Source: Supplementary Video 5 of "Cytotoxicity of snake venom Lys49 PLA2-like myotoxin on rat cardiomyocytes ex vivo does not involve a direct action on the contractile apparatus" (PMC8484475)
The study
The authors apply Myotoxin II (Mt-II), a Lys49 phospholipase A2 homolog without enzymatic activity from Bothrops asper venom, to single heart muscle cells isolated from adult male Lewis rats, and test how it acts on them.

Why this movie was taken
It is the counterpart of a movie of a cell given Mt-II alone. Two intact ventricular cardiomyocytes, on a laminin-coated coverslip in HEPES solution, are filmed shortly after exposure to 50 µg/mL Mt-II in the presence of 50 µM para-aminoblebbistatin (AmBleb), a myosin inhibitor added before the toxin. Bright field, 40X, 37 °C, a single panel; there is no fluorescent marker. The printed text is in German: creation time, channel, image interval (50 ms), elapsed time t and image size. The clock runs from 0 to about 20.75 s (last digits blurred); many file frames are repeats. The scale bar is 200 pixels; its length in µm is not given.

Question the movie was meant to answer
How do the shape and length of intact cardiomyocytes behave under Mt-II when myosin is inhibited?

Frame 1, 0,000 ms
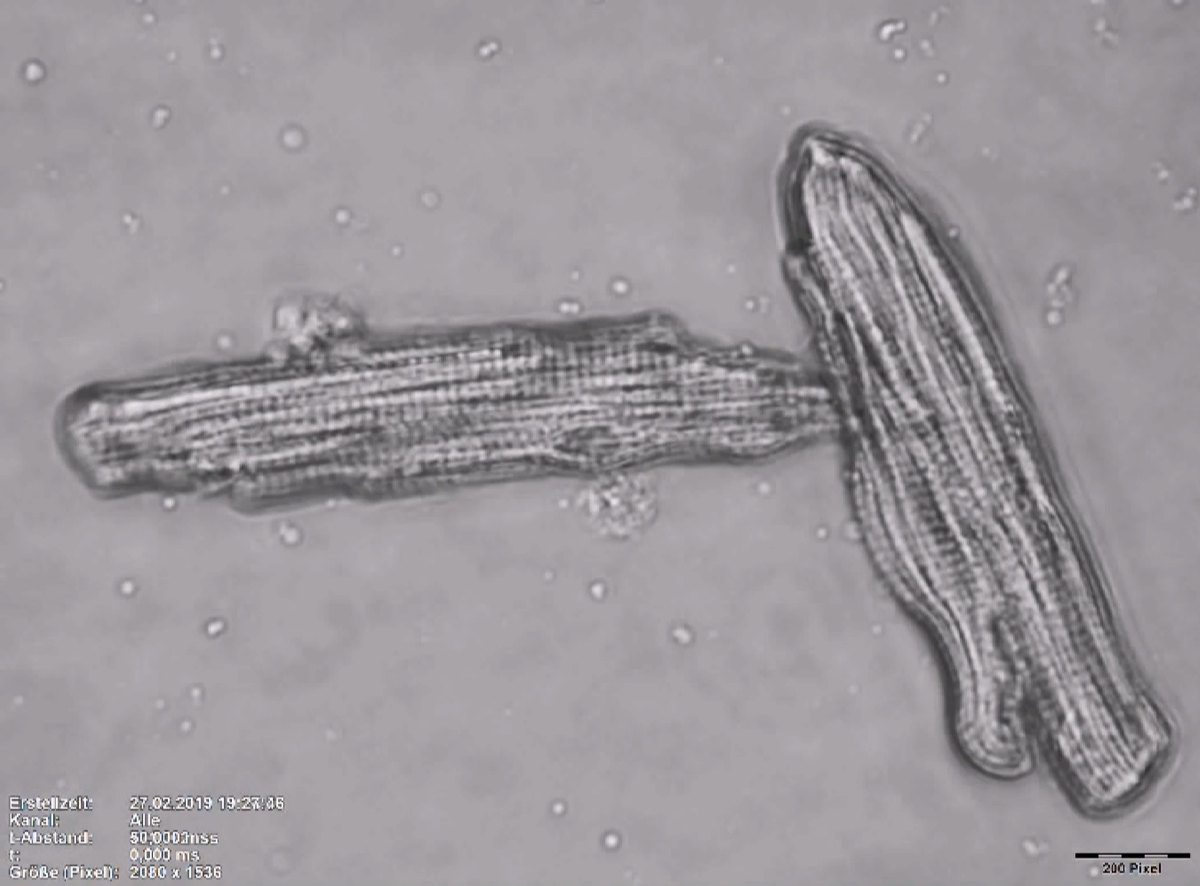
Two adult rat ventricular cardiomyocytes lie with the end of one against the flank of the other. Each is packed with myofibrils, chains of sarcomeres in which myosin pulls on actin. Normally, depolarisation lets calcium in through L-type channels, the sarcoplasmic reticulum releases more, and calcium binding to troponin C lets cross-bridges form. Pumping and extruding the calcium then allows the cell to relengthen.

Mt-II threatens this control at the sarcolemma. In skeletal muscle, such Lys49 homologs disrupt the membrane without hydrolysing phospholipid, and the calcium that floods in drives hypercontraction. AmBleb should hold myosin in a state that binds actin only weakly, so calcium could still rise but would generate little force. The experiment thus asks whether toxin-induced shape change needs myosin, or follows from membrane damage itself.

At clock zero both cells are still long rods, with fine cross-striations showing sarcomeres in register and lengthwise streaks that are probably myofibril bundles and rows of mitochondria. Their stepped ends, and the deep cleft forking one of them, probably reflect former junctions with neighbouring cells. Neither cell is rounded, obviously blebbed or crossed by contraction bands, so neither has hypercontracted. Without a calcium or membrane marker, the frame cannot show whether the toxin has already breached the sarcolemma.

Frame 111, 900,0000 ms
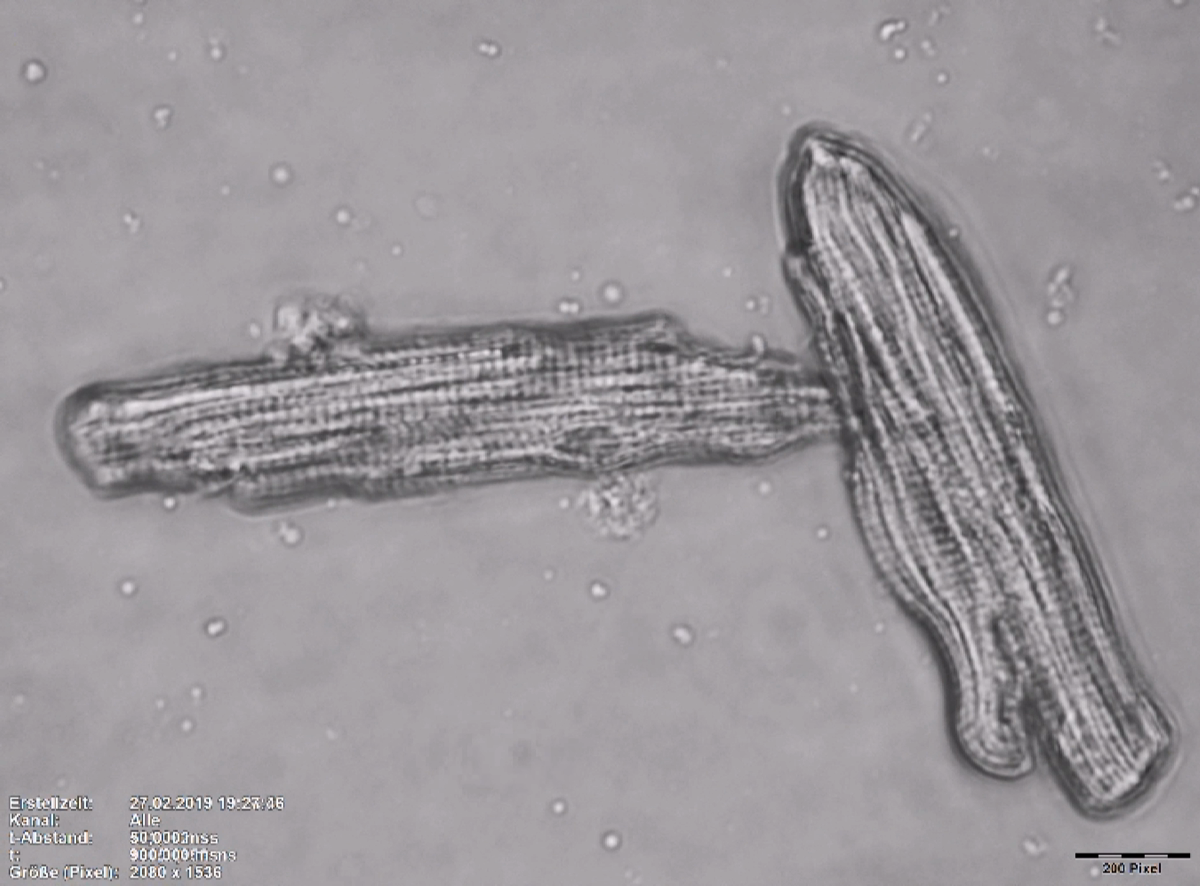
Both cardiomyocytes hold their resting length through these 900 ms. Their ends, the contact between them and the cleft in the forked cell stay in place, and the cross-striations keep their spacing, so no sarcomere group is visibly shortening or being stretched by a contracting neighbour. The stillness is real and not just repeated frames, because loose particles in the bath shift meanwhile.

In uninhibited rat myocytes at this temperature, a twitch is over within a few hundred milliseconds and a calcium wave crosses much of a cell in about a second. Neither a twitch nor a travelling contraction band is visible here. That fits AmBleb uncoupling calcium from force, but quiescent cells without a calcium rise would look the same, and the toxin may not yet have acted. The smooth, unblebbed margins show no gross swelling, though they cannot rule out small membrane leaks.

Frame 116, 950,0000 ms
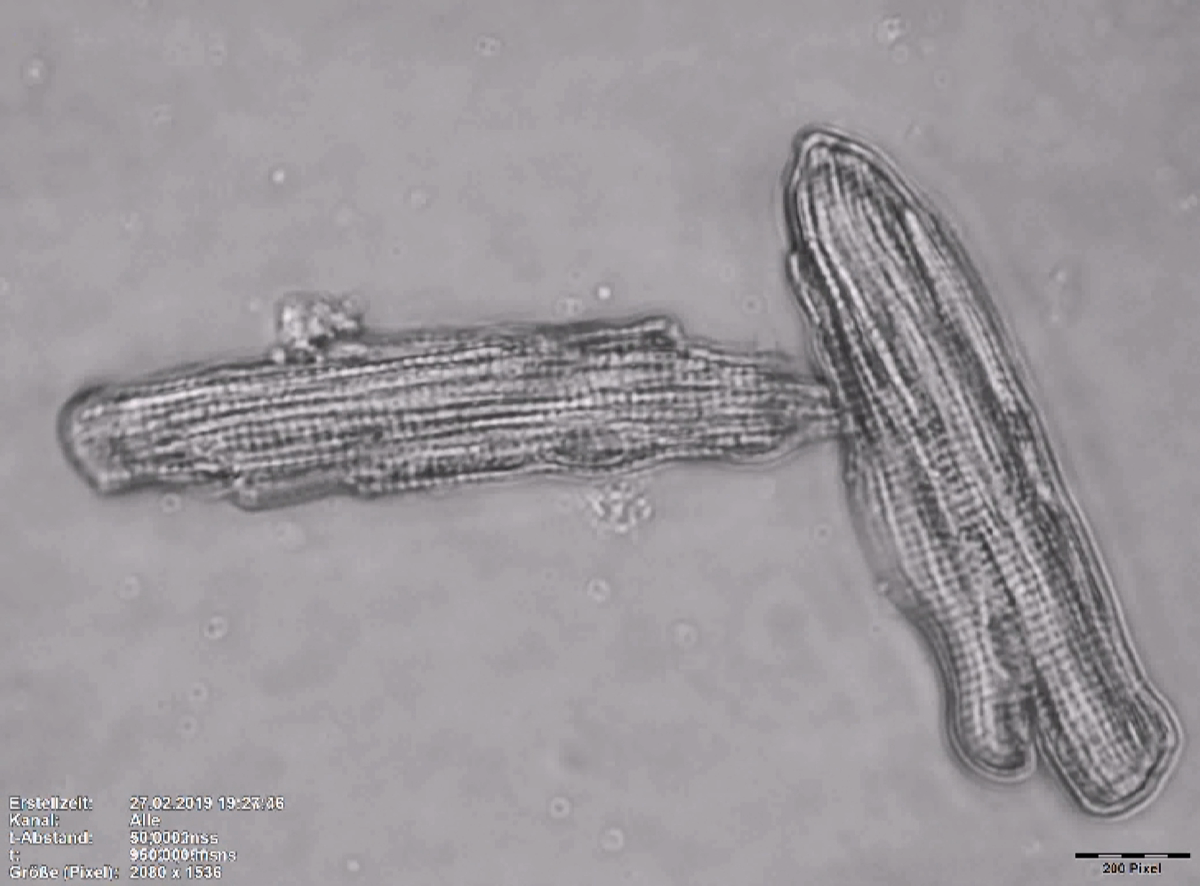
Neither cardiomyocyte shortens or changes shape over this 50 ms step. Their ends, the contact between them and the cleft in the forked cell stay in place. The darker edges and streaks have altered because the focal plane moved, since the loose bath particles change with them, so this is not swelling or myofibril rearrangement.

The new plane does give a better view of the contractile lattice. Cross-striations now run clearly along much of both cells, including both arms of the forked one, with no clumped or torn-looking stretch. The sarcomeres are therefore still in register, which argues against local hypercontraction hidden by the earlier focus.

An uninhibited rat myocyte at 37 °C would be well into shortening 50 ms after a stimulus, so no twitch started early in this step. That still fits either myosin held weakly bound by AmBleb or simply no calcium rise.

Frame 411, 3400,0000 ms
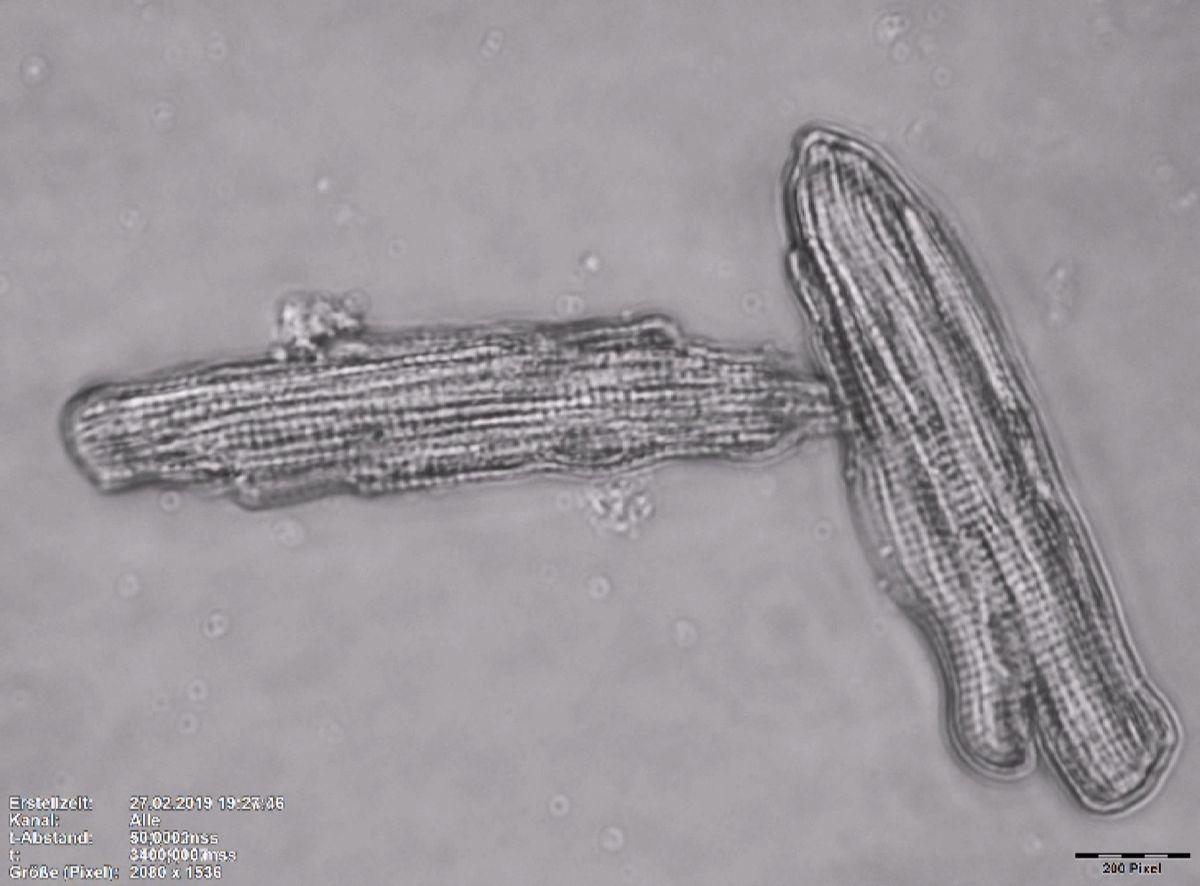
The abutting cardiomyocyte starts to shorten here, very slowly. From about 2 s its striations draw toward the middle of the cell from both ends, and by 3.4 s the striated length is about 0.5% shorter. The two halves move in opposite directions, so this is not stage drift. The forked cell changes by less than 0.1%, so it is not a slow change of focus or scale either. By eye both cells still look like resting rods: striations stay in register, no contraction band travels along either cell, and neither margin bulges or blebs.

A sustained contracture, driven by calcium leaking steadily through a damaged sarcolemma, should build up over seconds and pull both ends inward, and this small shift is probably its beginning. AmBleb would leave few force-generating cross-bridges, which have to work against titin, microtubules and laminin attachment, so slow movement is expected. The steady outline gives no sign of gross osmotic swelling, which would not need myosin.

The movement alone cannot show that Mt-II has raised calcium. In the forked cell, calcium entry without force and a membrane not yet breached would still look the same.

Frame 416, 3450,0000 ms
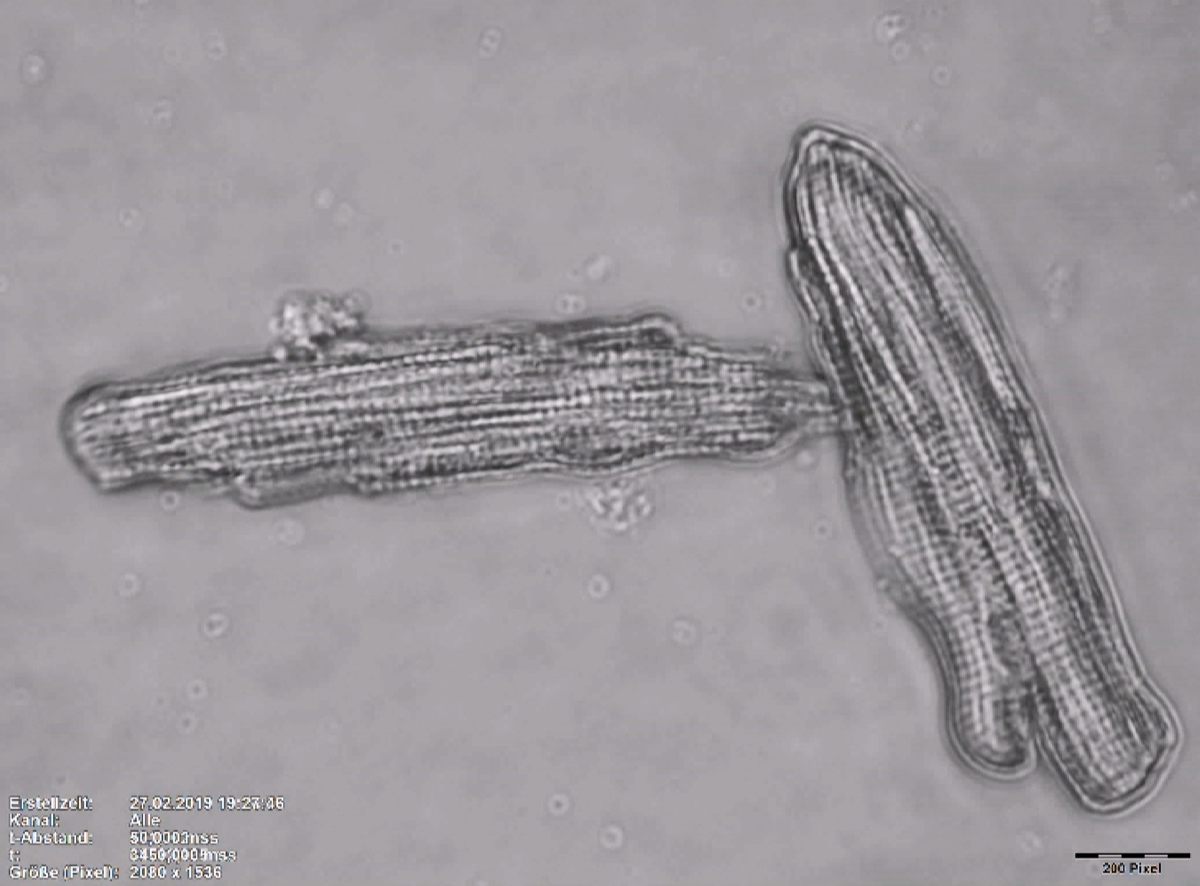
The forked cardiomyocyte stays relaxed over this 50 ms step, and the abutting cell's slow shortening is too small to see in so short a time: at its recent pace it would lose only a few hundredths of a percent of its length. Both cells' ends and the forked cell's cleft look unchanged. The striations are slightly crisper in places, which is an imaging difference and not a change in the myofibrils. Nearby bath particles do move, so this is a new moment and not a repeated frame.

The contact between the cells gives a local check on force. The tapered end of one cell narrows to thin processes against the other's flank, and an abrupt pull would probably drag or buckle them. They stay as they were, and the flank beside them is neither dented nor pulled out.

So neither cell twitches, as expected with AmBleb-inhibited myosin, and whatever force the abutting cell makes is weak and slow. The step adds little evidence about whether Mt-II has raised calcium.

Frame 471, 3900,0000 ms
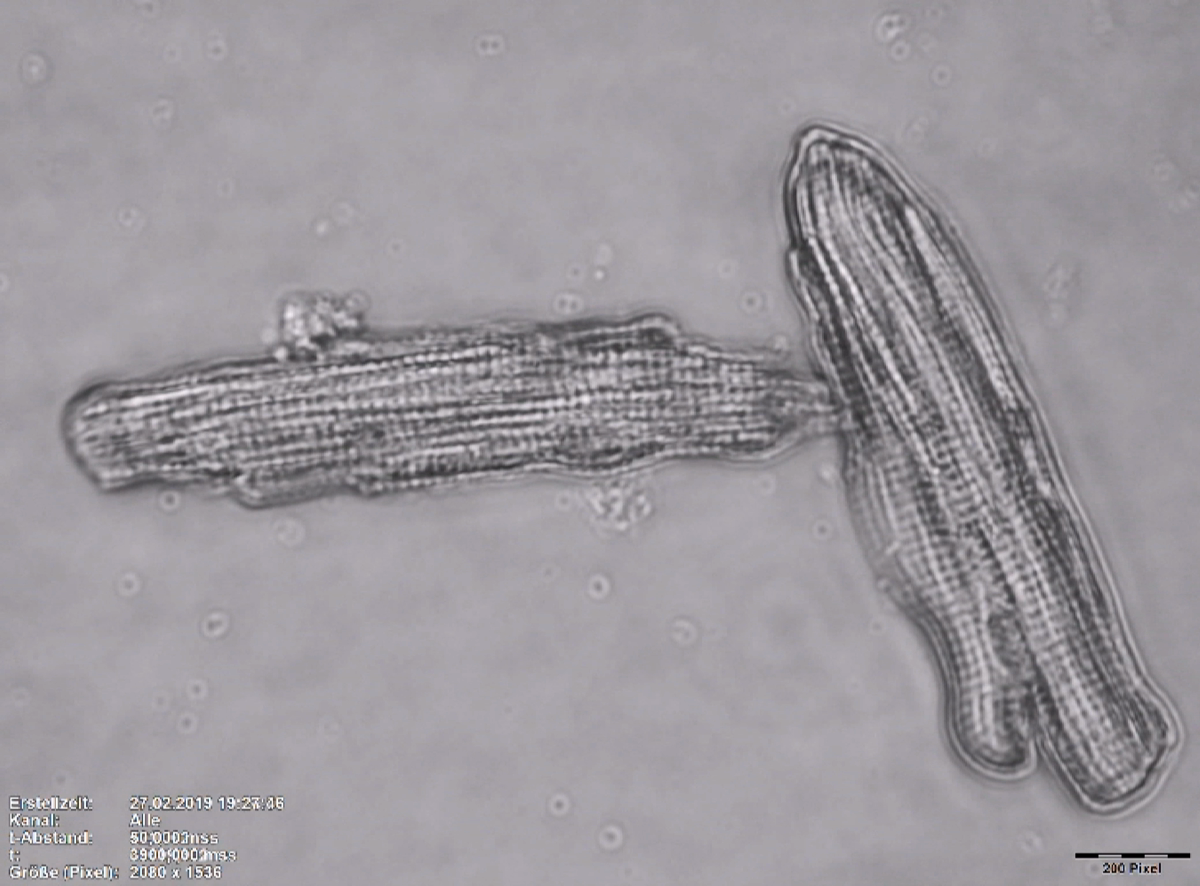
The abutting cardiomyocyte keeps shortening slowly, by roughly another 0.3% in these 450 ms, and is now about 0.8% shorter than at 950 ms. Its free end creeps inward by a tenth or two of a percent of cell length and the opposite half moves the other way by a similar amount, while the forked cell stays still. The pace has picked up since the start of the movement.

This is a long enough window for an uninhibited rat myocyte at 37 °C to shorten and largely relengthen, and neither cell does so: the cleft and the register of the striations hold throughout, so no twitch came and went. In the granular clump against the abutting cell's flank small particles shift while the sarcolemma beneath stays smooth, so the clump is probably debris jostled by the bath, not a toxin-induced bleb.

Gradual shortening from both ends without a twitch fits a steady, weak activation of myosin that AmBleb does not fully suppress. It does not show whether calcium let in by Mt-II is the cause.

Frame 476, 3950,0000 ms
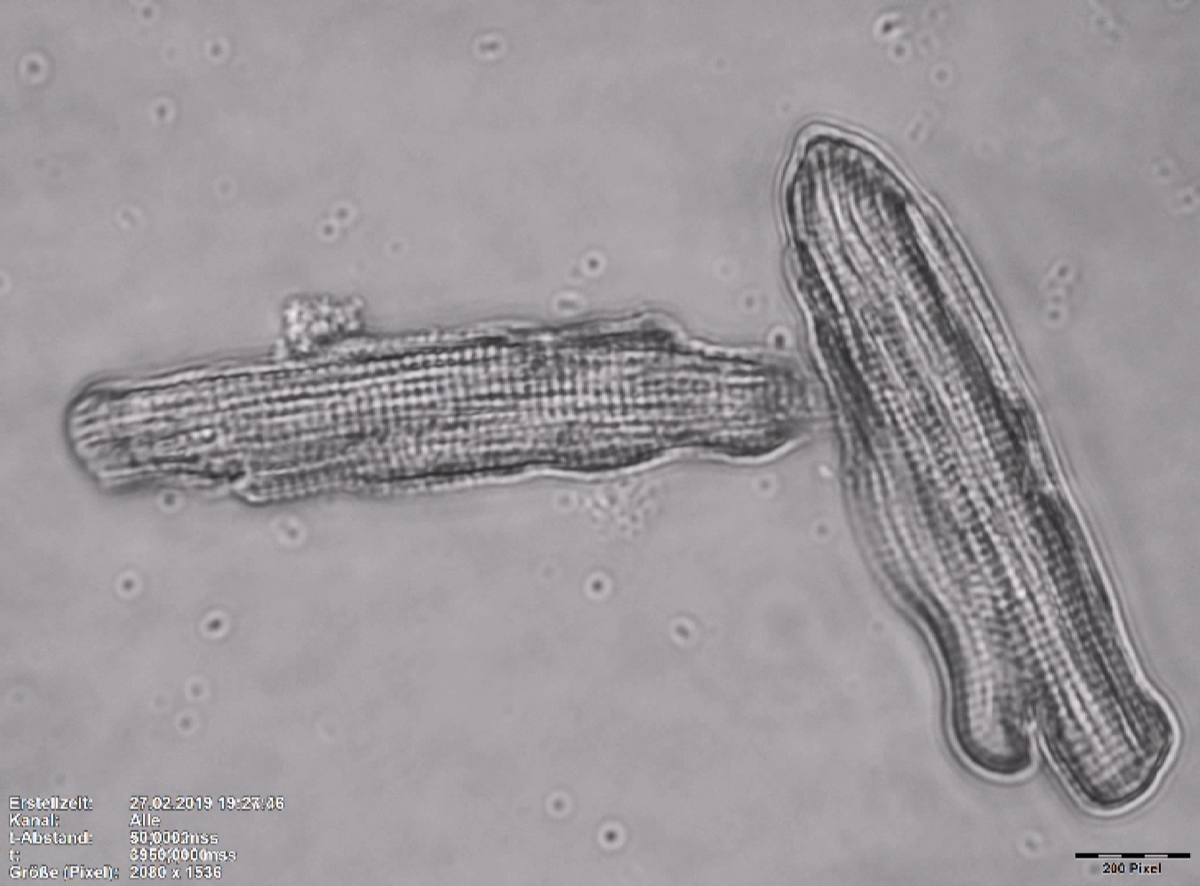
Neither cardiomyocyte visibly moves over this 50 ms step, and a change of focus would hide the tiny creep expected of the abutting cell. Bath particles change appearance together with the streaks and edges, so the new look is optical. The fine processes at the contact have faded for the same reason; there is no sign that the tapered end behind them has jumped back, so this is not detachment by a contracting cell.

The new plane shows striations crossing much of the abutting cell's width in nearly straight lines, so neighbouring myofibrils are aligned side by side as well as along their length. In heart muscle generally, desmin links adjacent Z-discs and costameres anchor the outer ones to the sarcolemma. Myofibrils shortening unevenly across the width would probably skew these lines, and no such distortion is visible, so the slight shortening so far has been shared evenly between them.

That argues against a local contraction clump in this part of the cell. It fits largely AmBleb-inhibited myosin, but intact alignment does not show whether Mt-II has made the sarcolemma leak calcium.

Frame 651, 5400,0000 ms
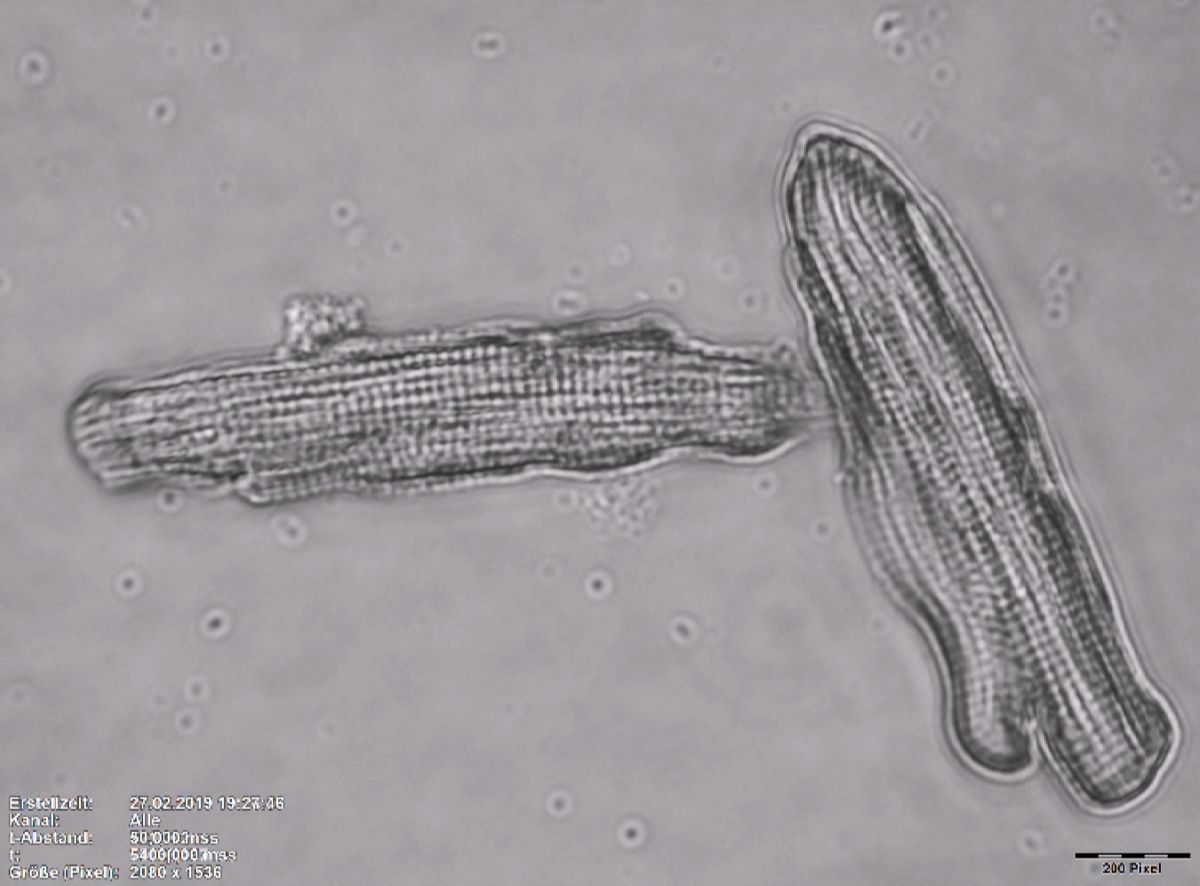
The abutting cardiomyocyte shortens by about another half percent over these 1.45 s. Striations in its free half shift toward the middle and those in the half near the neighbour shift back by a smaller amount, so both ends are being drawn in. There is still no twitch and no travelling contraction band, and the fine processes still reach the neighbour's flank.

The forked cell offers a check on uneven force and shows none. Its two arms are joined at one end and separate at the other, so if calcium activated the myofibrils in one arm more than the other, the tips would probably shift relative to each other and the cleft would change width. The tips and cleft hold position, and the striations running into the arms keep their spacing. The small bright body now against this cell's flank, just beyond the contact, was probably a bath particle seen close by earlier, so it is not good evidence of a membrane bleb.

Two cells in one bath are thus beginning to differ. AmBleb may hold cross-bridge force below the threshold for movement in one and not quite in the other, or Mt-II may have breached only one; the movie cannot tell which.

